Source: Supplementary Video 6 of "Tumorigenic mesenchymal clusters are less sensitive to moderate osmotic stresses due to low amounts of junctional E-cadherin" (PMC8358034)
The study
The authors add polyethylene glycol (PEG 300) to the medium to apply moderate hyperosmotic stress to small clusters of non-tumorigenic or tumorigenic cells, and measure migration, stiffness, volume and the role of cell-cell junctions.

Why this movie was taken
It belongs to a series filmed with and without PEG. By file number and the supplementary list it shows clusters of MDA-MB-231 cells (human tumorigenic mesenchymal breast line) on glass with 2.5% (v/v) PEG in the medium; no label in the frames confirms the cell line or treatment. The methods describe fibronectin-coated glass, and an 8 h control recording in normal medium before PEG is added. Single panel: nuclei, stained live with SiR-DNA, are white or grey on black (confocal, x20 lens). Coloured boxes and lines are overlays, presumably from the cell-tracking software, not fluorescence; only some nuclei carry them. The stated duration is 8 h over 96 frames, so about 5 min per frame if evenly spaced. No clock or scale bar.

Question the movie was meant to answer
How do the cells in these clusters move, how far and how fast, while under moderate osmotic stress?

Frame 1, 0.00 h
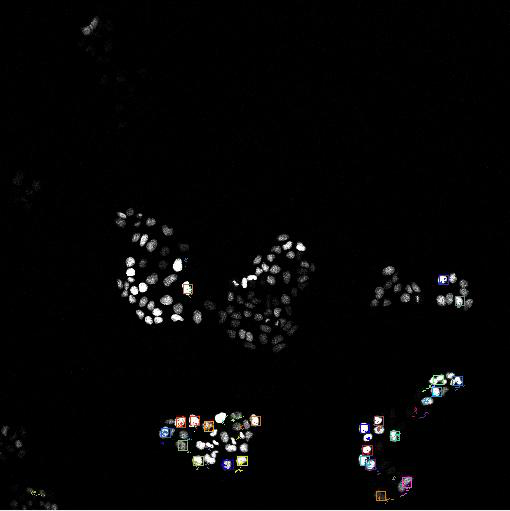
These are clusters of cells in culture seen only through their DNA: SiR-DNA marks nuclei, leaving cell bodies, protrusions and junctions invisible. Which line they are is not settled. The supplementary list calls this file MDA-MB-231 in PEG, yet the identical recording is also posted as Supplementary Video 2, described as MDCK in PEG. The difference matters. MDA-MB-231 is a mesenchymal breast line that clumps much more once E-cadherin is added to it (PMC2656544), so its neighbours should separate easily, whereas MDCK is an epithelial kidney line held in sheets by E-cadherin. On fibronectin either would grip through integrins and crawl by actin protrusion and actomyosin pulling. PEG draws water out, which shrinks and crowds the cell interior; the experiment asks how that alters migration.

At the start, the cells already lie in flat, separate islands. Two large islands hold dozens of nuclei each and nearly meet; others contain roughly ten to thirty, and one forms a loose, gapped arc. Their close, even packing fits an epithelium at least as well as a mesenchymal line. Most nuclei are smooth ovals. A few are small, very bright bars or clumps, probably condensed for mitosis, though death is possible. Path lines are already drawn, so they cannot be read as movement seen so far, and tracked nuclei are concentrated in the smaller islands.

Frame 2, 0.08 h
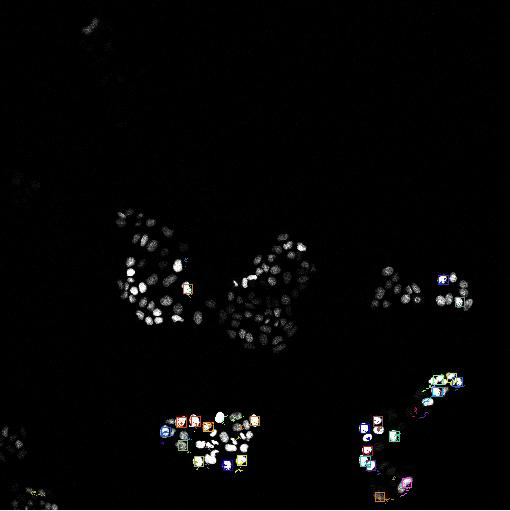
The cells hold their places over these five minutes: almost every nucleus keeps its position and neighbours, and no island spreads, splits or merges. That fits crawling cells and does not show that PEG has stalled them. In other work single MDA-MB-231 cells cover about 2 µm in this time, and about 1 µm in PEG 300 (PMC8242012), a small fraction of a nucleus either way.

The clearest change is in the small island toward the right. One cell's DNA was a narrow bar at 0.00 h and is now a ring with a hollow centre. That is how a metaphase plate looks first from its edge and then face-on, with the chromosomes arranged around the spindle, so this cell is probably turning its spindle just before dividing. A second narrow bar, at the inner edge of the second large island, may be another plate.

Nuclear size does not fall visibly. Water loss usually takes seconds to minutes, so if PEG was added before recording, most shrinkage was probably already over. Many nuclei in the two large islands dim while some in the compact lower island brighten, more likely a focus change than altered DNA.

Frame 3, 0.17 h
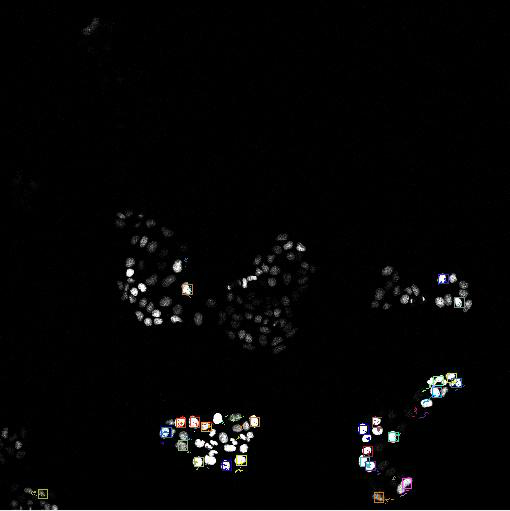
Two cells probably pass through anaphase, the first divisions seen. In the small island toward the right, the cell whose DNA formed a hollow ring at 0.08 h now has two parallel bars lying about one nuclear length apart, on either side of the ring's position. At the inner edge of the second large island, a bright DNA bar is likewise replaced by two small bodies about one nuclear length apart: a bright one displaced outward and a dimmer one beside the neighbouring nucleus. Once cohesin is cut, the spindle pulls sister chromatids apart over a few minutes, which explains a compact plate giving way to a separated pair within one frame interval. A dying nucleus would more likely round up or break into several uneven pieces, and a neighbour entering focus would not explain why both pairs straddle the old plate. If PEG is present, its stress allows chromosome segregation.

The islands otherwise hold their shape, and most cells keep their neighbours. Nuclei in separate islands shift slightly the same way, which looks like stage drift rather than crawling in concert. Intact nuclei show no clear shrinkage.

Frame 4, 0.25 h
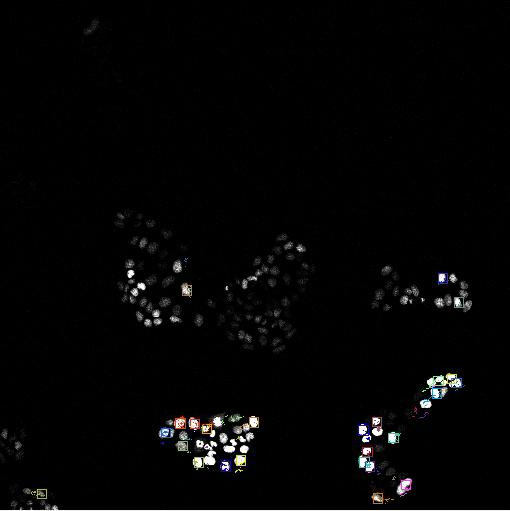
The two cells that have just separated their chromosomes now hold the two sets apart. In the small island toward the right, the two DNA bars stay about one nuclear length apart and begin to lose their crisp edges. At the inner edge of the second large island, the outer body moves only slightly farther out while its dimmer partner stays beside the neighbouring nucleus. Fast separation followed by a plateau is what a spindle does when it finishes elongating; a cell crawling away, or a dead fragment drifting off, would not stop at a matched spacing.

In the compact lower island, at least one bright nucleus opens into a ring with a dark centre, probably chromosomes gathering around the spindle and seen along its axis. At that island's upper edge, a tracked nucleus shifts inward by about a third of its length and its smooth outline turns ragged, perhaps early chromosome condensation or a pull from neighbours, though tracking marks blur its border.

The other cells keep their arrangement, apart from a slight shift shared by every island that looks like stage drift. Intact nuclei show no consistent shrinkage, so there is still no sign of fresh water loss.

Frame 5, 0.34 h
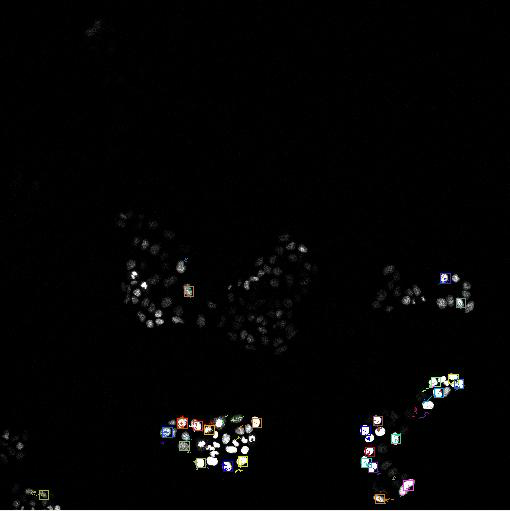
More cells appear to be preparing to divide. In the compact lower island, a nucleus at the outer edge turns from grey and smooth into a bright ring with a notch and a dark centre. That is probably condensed chromosomes arranged around a spindle seen along its axis. Deeper in the same island, the DNA that formed a ring at 0.25 h closes into a solid oval, as a plate turning toward edge-on would. Saturation hides finer detail, so neither reading is certain.

The two pairs of separated chromosome sets, in the small island toward the right and beside the second large island, persist without moving farther apart and dim together. Daughter chromatin may be starting to decondense, although many neighbours dim too, probably through focus.

The cells otherwise keep their places, with no visible spreading, detachment or coordinated advance. Nuclei in every island shift together by about a fifth of a nuclear length, again better explained by stage drift than migration. With that removed, most cells have moved too little to measure. In the upper end of the loose arc, one tracking box moves against the drift, possibly switching between adjacent nuclei. Intact nuclei still show no consistent shrinkage.

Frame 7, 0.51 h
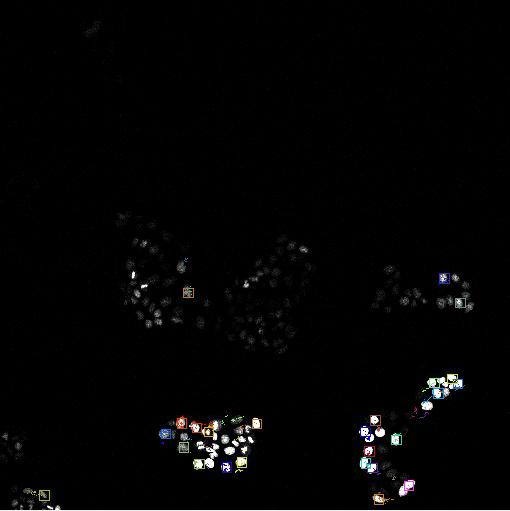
A cell on the left side of the compact lower island probably passes through anaphase. Its DNA, a ring at 0.25 h and a solid oval at 0.34 h, becomes a slim bar by 0.42 h and two parallel bodies by 0.51 h. That sequence, plate seen face-on, plate seen edge-on, then two sets, fits spindle rotation followed by chromatid separation.

Two cells in the first large island now look as though they are lining up their chromosomes. Their bright DNA has narrowed from blunt clumps into smooth bars, the inner one first and the outer one a few minutes later, set nearly at right angles. Spindle microtubules attach to the kinetochores and bring the chromosomes to the cell's midplane, giving a bar when seen edge-on. No chromatids have separated in this pair.

The notched outer nucleus in the compact island also becomes a slim bar, perhaps another plate. If PEG is present, the stress has not stopped these cells from reaching metaphase or anaphase. The separated sets beside the second large island and in the small island fade along with many neighbours. Otherwise the islands keep their arrangement, with little migration beyond shared drift.

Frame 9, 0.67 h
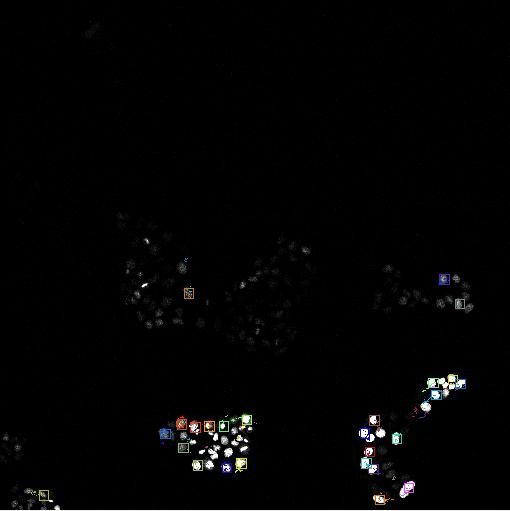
One cell in the first large island probably enters anaphase. The outer of its two DNA bars shortens and then, by the latest frame, gives way to two small, dim bodies on either side of its former position, about one nuclear length apart. That is where cohesin cleavage would let the spindle pull sister chromatids. The inner bar stays intact, as expected if that cell is still at metaphase. Near the upper edge, a grey nucleus condenses into a slim bar, probably another plate.

The cell that split its DNA in the compact lower island at 0.51 h now has its two sets more than a nuclear length apart, consistent with spindle elongation. In the second large island, a nucleus becomes a bright bar by 0.59 h and keeps that shape, probably a further plate, so several islands contain dividing cells.

Most cells still keep their neighbours. At the upper corner of the compact island, a bright nucleus now lies about one nuclear length inward of the previously tracked one, but the tracking boxes were reassigned here, so this may be a different cell. Fast migration is not established, and general dimming prevents a sound reading of nuclear shrinkage.

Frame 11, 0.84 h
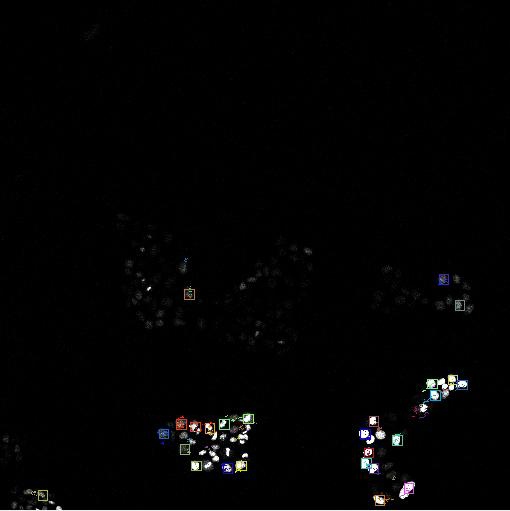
Two more cells in the first large island appear to pass through anaphase. In the cell whose inner DNA bar had persisted, a gap opens within the bright DNA, and then two compact bodies lie about a nuclear length apart across the old bar. The plate near the upper edge first dims and broadens, as if turning face-on, then gives way to two small bodies on opposite sides of its former position. Spindle pulling after cohesion is lost explains both.

In the second large island, one cell turns its plate: its DNA bar stands upright at 0.67 h, is oblique at 0.76 h and lies flat by 0.84 h. Spindles often rotate before anaphase as cortical pulling sets the division axis. The bar seen there since 0.59 h persists. At the outer side of the compact lower island, a tilted bar at 0.67 h is replaced at 0.76 h by bodies on either side, a less certain anaphase because neighbours crowd it. Deeper in, a large round nucleus narrows into a bar, probably another plate.

In the loose arc, a large round nucleus becomes smaller and ragged, perhaps condensing its chromosomes. If PEG is present, chromosome segregation continues; cytokinesis cannot be seen. The islands hold their arrangement, with little measurable migration.

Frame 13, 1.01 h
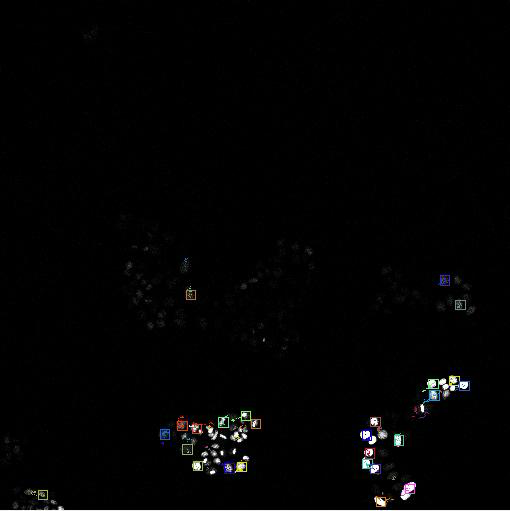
Three cells in the compact lower island probably pass through anaphase within the same five minutes. Deep in the island, the upright DNA bar seen at 0.84 and 0.93 h is replaced at 1.01 h by two slim parallel bars, one on each side and about one nuclear length apart, the clearest separation of sister chromatids so far. At the upper corner, a single bright mass gives way to two smaller bodies about a nuclear length apart. At the lower edge, a round nucleus narrows to a bar, turns ring-like at 0.93 h and is then replaced by a bright body farther out and another inward, just over a nuclear length apart. A spindle pulling chromatids explains these sudden, near-symmetric jumps better than crawling.

In the second large island, the bar seen since 0.59 h dims and by 1.01 h two bodies flank its place, probably another anaphase, while the plate that turned stays intact to 0.93 h. Several divisions at once suggest an actively cycling population, and if PEG is present it does not block mitosis.

The other islands keep their arrangement. The separated DNA bodies in the first large island fade; daughter chromatin may be decondensing, but so many neighbours dim that focus loss remains likely.

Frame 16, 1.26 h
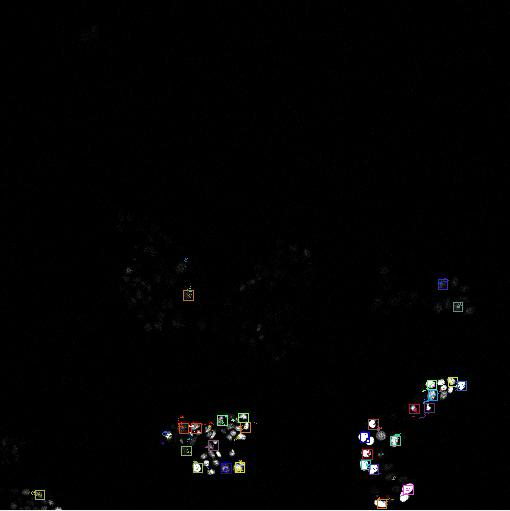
A cell bridging the gap in the loose arc probably completes anaphase. Its narrow, bright DNA mass persists until about 1.09 h, then two smaller bodies lie on either side of its former position by 1.18 h, roughly 1.3 nuclear lengths apart. Their spacing hardly changes by 1.26 h, so the separation is fast and then stops, as expected when the spindle finishes elongating. In the second large island, the plate that had turned flat gives way by 1.09 h to two bodies one above and one below it, about a nuclear length apart, so it too segregates its chromosomes. On the left of the compact lower island, a nucleus thins to a slanted sliver at 1.09–1.18 h, and two faint bodies flank its place at 1.26 h, perhaps another anaphase.

At the upper corner of the compact island, the outer of the two bodies separated by 1.01 h moves inward steadily by most of a nuclear length and ends closer to its presumed sister. It could be a daughter cell respreading, crawling or being pulled by its neighbours. Most other cells keep their neighbours, so movement remains local rather than collective. Further dimming in the large islands leaves nuclear volume unreadable.

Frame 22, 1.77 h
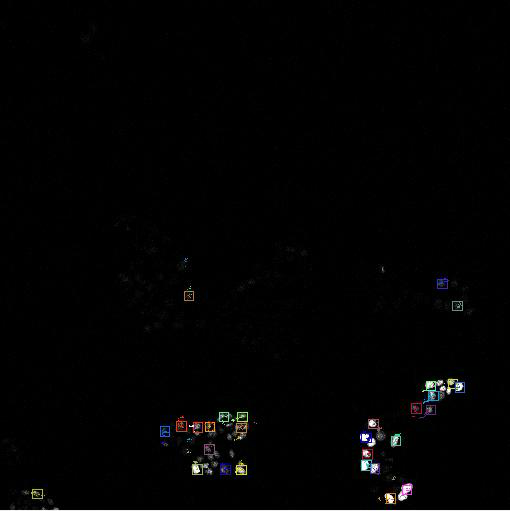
Two cells probably pass through anaphase at nearly the same moment. At the outer edge of the compact lower island, condensed DNA narrows into a slim bar by 1.43 h, and two small bodies lie on either side of it by 1.52 h. In the lower group of the loose arc, a dim, grainy nucleus condenses into a bar by 1.35 h, tilts, and is replaced by two bodies about one nuclear length apart at 1.52 h. Both pairs then dim, which fits chromatin decondensing after segregation, although focus loss or bleaching would also dim them. In the second large island a bar is bright at 1.43–1.52 h and then fades, perhaps a plate. In the small island toward the right, a dim nucleus becomes a bright sliver by 1.77 h, perhaps another.

The lowest tracked cell of the loose arc gives the clearest sign of migration so far. Over half an hour it closes by about four-fifths of a nuclear length on an adjacent pair of cells that barely shifts. This progressive movement suggests actomyosin-driven crawling, or pulling through an unseen contact, rather than drift. Most other cells keep their neighbours, so if PEG is present, individual cells can still move while their islands hold together.

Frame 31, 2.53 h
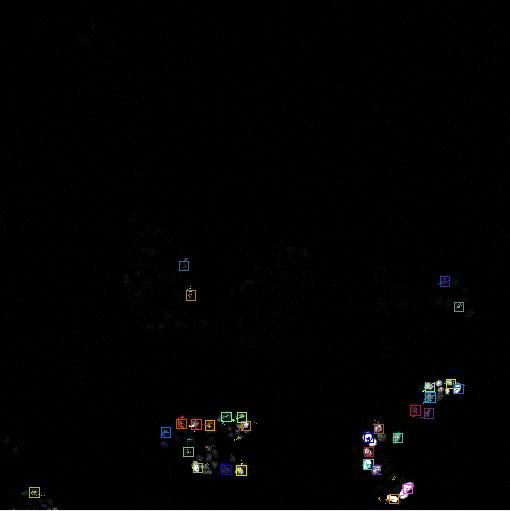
Individual cells now account for most of the visible movement, while the islands hold together. In the middle of the loose arc, the uppermost cell of the lower group moves inward by just over half a nuclear length, mostly between about 1.85 and 2.27 h. If its nucleus is a typical 15 µm or so, that is very roughly 15–20 µm/h for this burst, plausible for actomyosin-driven crawling, although neighbours could be pulling it. The arc's lowest cell closes slightly further on its adjacent pair. In the island at the lower left corner, the tracked cell instead edges outward by about a third of a nuclear length. These differing directions argue against stage drift and suggest loosely coupled cells.

The arc's two halves also draw closer by about 0.3 of a nuclear length, perhaps through shared traction.

The DNA sliver in the small island thins by 1.85 h and is gone by 2.02 h with no visible pair, so its suspected mitosis remains unproven. No new chromatid separation is clear.

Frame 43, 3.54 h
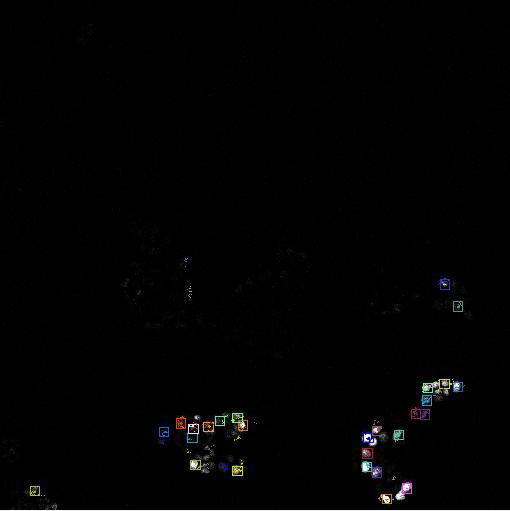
One cell at the upper edge of the compact lower island probably passes through anaphase. It holds a single bright DNA bar until about 3.20 h; by 3.37 h two bright bodies lie more than a nuclear length apart, one displaced outward, and the outer one is dimmer and rounder by 3.54 h. Spindle-driven chromatid segregation followed by decondensing chromatin fits this abrupt change, so if PEG is present, division continues hours into the recording.

Between divisions, cells crawl without holding a direction. The arc's lowest cell now retreats steadily from the adjacent pair by more than half a nuclear length, reversing its earlier approach, which argues against a lasting pull between them. In the arc's gap, two cells, probably the daughters separated by 1.18 h, draw together gradually, perhaps respreading or tugging through residual contacts. The islands remain intact, but this back-and-forth motion would give little net displacement. Dimming still prevents any reading of volume.

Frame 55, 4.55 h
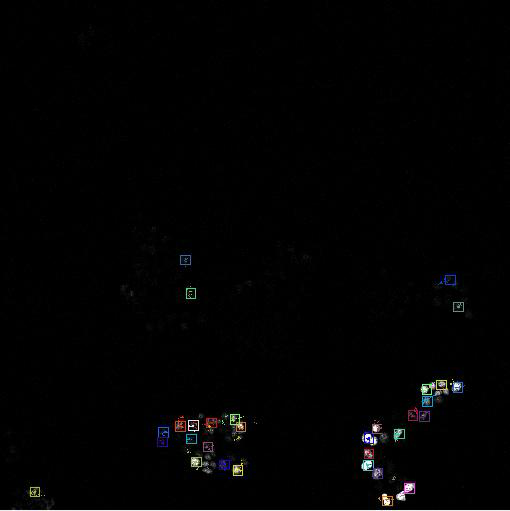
The cells mostly shuffle in place over this hour, and each island keeps its shape. The arc's lowest cell stops retreating and now holds its distance from the adjacent pair. The two probable daughters in the arc's gap move apart again by about a third of a nuclear length, mostly at the end, reversing their approach. This weakens the idea of a steady pull between them and fits weakly persistent crawling with loose coupling, so net displacement stays small.

In the small island to the right, one cell holds compact, bright DNA until 3.87 h and loses it by 4.04 h. Its tracking box then lies first on one side of the old position and later on the other. The tracker may be jumping between daughters after anaphase, but no clear pair is visible, so focus loss or a tracking error remains possible.

At the compact lower island's upper edge, the outer DNA body separated by 3.37 h fades further, consistent with decondensing chromatin.

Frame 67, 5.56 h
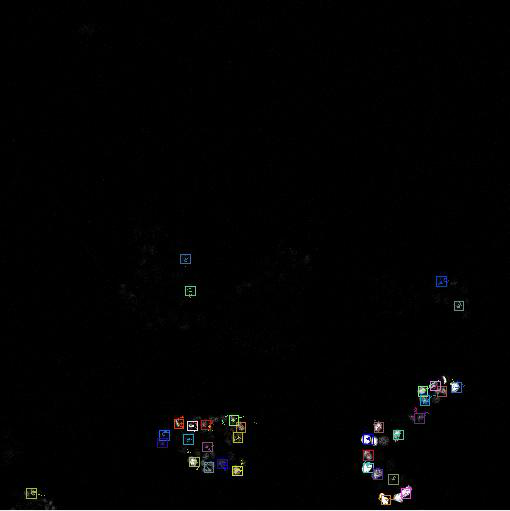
A cell at the outer edge of the loose arc's upper end is probably condensing its chromosomes for division. Its oval nucleus breaks into a brighter, ragged shape from about 4.88 h, then narrows to a slim, slightly curved bar by 5.39–5.56 h. This gradual compaction fits mitotic entry and a plate seen edge-on, but no chromatids separate, and the curved sliver could also be dying chromatin. If it is a plate, cells are still entering mitosis more than five hours in.

Elsewhere, crawling remains slow and individual. In the arc's adjacent pair, the upper cell moves about half a nuclear length toward the lowest cell, so this pair is not simply a fixed anchor. The lower left cell continues outward, more persistently than most. One cell in the compact island closes on its neighbour by a similar small step.

In the arc's gap, one probable daughter moves back toward the other, whose track ends by 5.05 h, perhaps through overlap or dimming. The right island's tracking box changes sides again after being lost, so that jump is not measurable migration.

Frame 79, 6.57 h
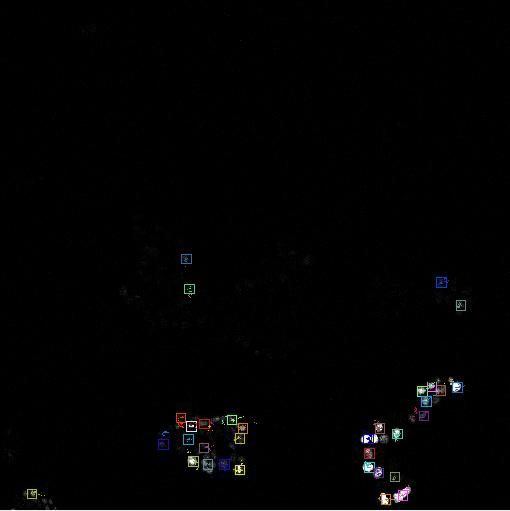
The cell at the outer edge of the loose arc's upper end probably completes anaphase. Its curved DNA bar is intact at 5.56 h, then by 5.73 h gives way to two small bodies on either side of its former position, separated across its width. They remain apart but are much dimmer by 6.57 h, consistent with decondensing daughter chromatin. This favours mitosis over dying chromatin, so cells are still dividing late in the recording.

At the upper corner of the compact island, a ragged bright nucleus jumps outward by about half a nuclear length at 6.06 h as a short bar, then stops and fades. This could be the outer chromatid set of another division, but no partner is clear.

Crawling remains slow and reversible. In the arc's gap, the tracked probable daughter again moves away by about a third of a nuclear length, and a dim nucleus shows beside it, perhaps its sister. The upper cell of the lower pair continues toward the lowest cell, while the islands stay intact.

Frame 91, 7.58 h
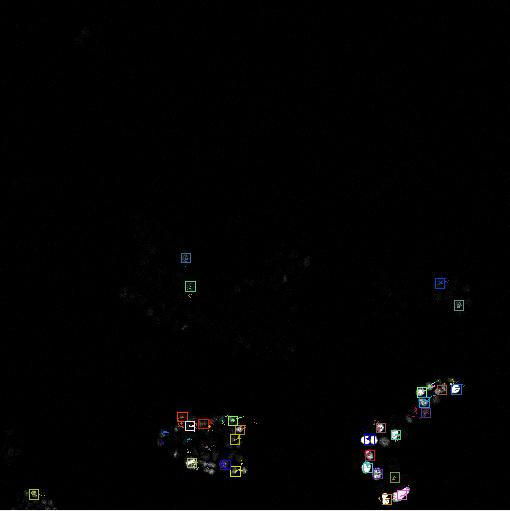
A cell at the lower outer corner of the compact island probably passes through anaphase. Its DNA is a single bright mass until about 7.07 h; by 7.16 h two bright bodies lie side by side, nearly a nuclear length apart, and by 7.58 h the outer one is dimmer. Abrupt separation followed by fading fits chromatid segregation and decondensing chromatin, although a neighbour coming into focus could mimic it. If PEG is present, cells are still dividing after seven hours.

Crawling remains slow and local. On the right side of the same island, a tracked cell slides steadily inward by about a third of a nuclear length. In the arc's gap, the tracked probable daughter moves toward the upper group and away from the dim nucleus beside it. The lower left cell, until now the most persistent, turns slightly back.

A bright sliver appears in the second large island from 7.24 h, perhaps a metaphase plate, but several untracked nuclei also brighten, so focus could explain it.

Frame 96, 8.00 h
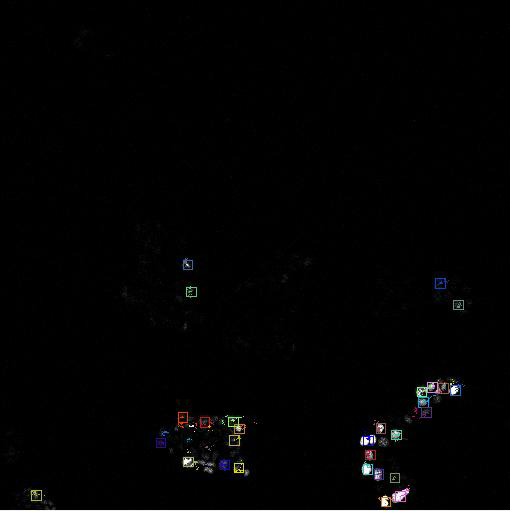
Two tracked cells in the first large island now move together, which is the nearest thing to coordinated migration so far. Over 25 minutes both advance steadily toward the compact lower island, the upper by roughly two-thirds of a nuclear length and the lower by about half. Tracked nuclei elsewhere barely shift, so this is not stage drift. Assuming 15 µm nuclei, this is very roughly 20 µm/h, plausible for actomyosin-driven crawling. Shared contacts or pressure from unseen neighbours could couple them, but two cells do not establish collective migration. The upper nucleus ends brighter and more compact, perhaps condensing its chromosomes or coming into focus.

The lower left cell continues turning back toward its island. In the compact island, the inner of the two DNA bodies separated by 7.24 h moves inward by under half a nuclear length, perhaps a daughter respreading.

The islands end largely intact, with slow, often reversing movement and continued division. Without a matched control, none of this can be attributed to PEG.

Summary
These cells are seen only through SiR-DNA in their nuclei, and their identity is unsettled: the file is listed as MDA-MB-231 in PEG, but the identical recording is also posted as Supplementary Video 2, MDCK in PEG. Cells on fibronectin normally crawl by actin protrusion, integrin grip and actomyosin pulling; PEG would draw water from them. No shrinkage was evident in the first 0.34 h, and later dimming made volume unreadable.

Cells mostly shuffled within their islands. The arc's lowest cell approached an adjacent pair by 1.77 h, then retreated by 3.54 h. Some motion was sustained: the arc's two halves drew together by about 0.7 nuclear lengths between 1.26 and 4.55 h and about 1.2 over the whole film, and by 8.00 h two cells of the first large island had moved together.

Division was frequent early. Roughly eighteen probable anaphases appeared, about fifteen between 0.08 and 1.6 h (the first two by 0.17 h), then others near 3.4, 5.7 and 7.2 h, each seen as compact DNA giving way to two bodies. The smaller islands stayed cohesive; the large ones became too dim to judge.

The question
The movie answers this partly. Cells move slowly and individually, often reversing (1.77, 3.54 and 4.55 h). After shared drift is removed, cells tracked almost throughout end a median of 0.7 nuclear lengths from their start (middle 80%: 0.3 to 1.1), only about 30% of the path they covered. Assuming 15 µm nuclei, that is very roughly 1.3 µm/h net, with short bursts of 15–20 µm/h or more. Hourly displacement falls from about 0.24 to 0.15 nuclear lengths.

The paper's recordings without PEG look very different. In both the MDA-MB-231 (Video 5) and MDCK (Video 1) files, tight clusters spread out, and long-tracked cells end about 3 and 2 nuclear lengths from their start. This fits slower migration in PEG, as reported for single MDA-MB-231 cells, whose median speed fell from 0.42 to 0.18 µm/min in PEG 300 (PMC8242012). It is not proof: those clusters start as compact balls with free space to spread into, these islands start already flat, and each condition is one film. No scale bar, reassigned tracking boxes and dimming also limit the figures.

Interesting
Which cells are these? One recording cannot be both lines. The cohesive, evenly packed islands fit MDCK better, and the listed MDA-MB-231 control scatters, but PEG could also restrain scattering. I am certain of the duplication and unsure of the identity. Ask the authors for the raw files, and stain E-cadherin and vimentin.

Cells divide throughout (0.17, 0.51–1.52, 3.54, 6.57 and 7.58 h), so the stress, if present, permits chromosome segregation. I am confident of many early divisions, but not that their rate falls, since dimming hides later ones. Film H2B and tubulin reporters with refocusing, with and without PEG, timing metaphase to anaphase.

The arc's halves converge without closing (1.26 to 8.00 h). Cells bridging the gap, including two probable daughters, could transmit traction. I am confident of the convergence, but the cause is a guess. Use traction microscopy, and cut the bridge by laser or inhibit myosin.

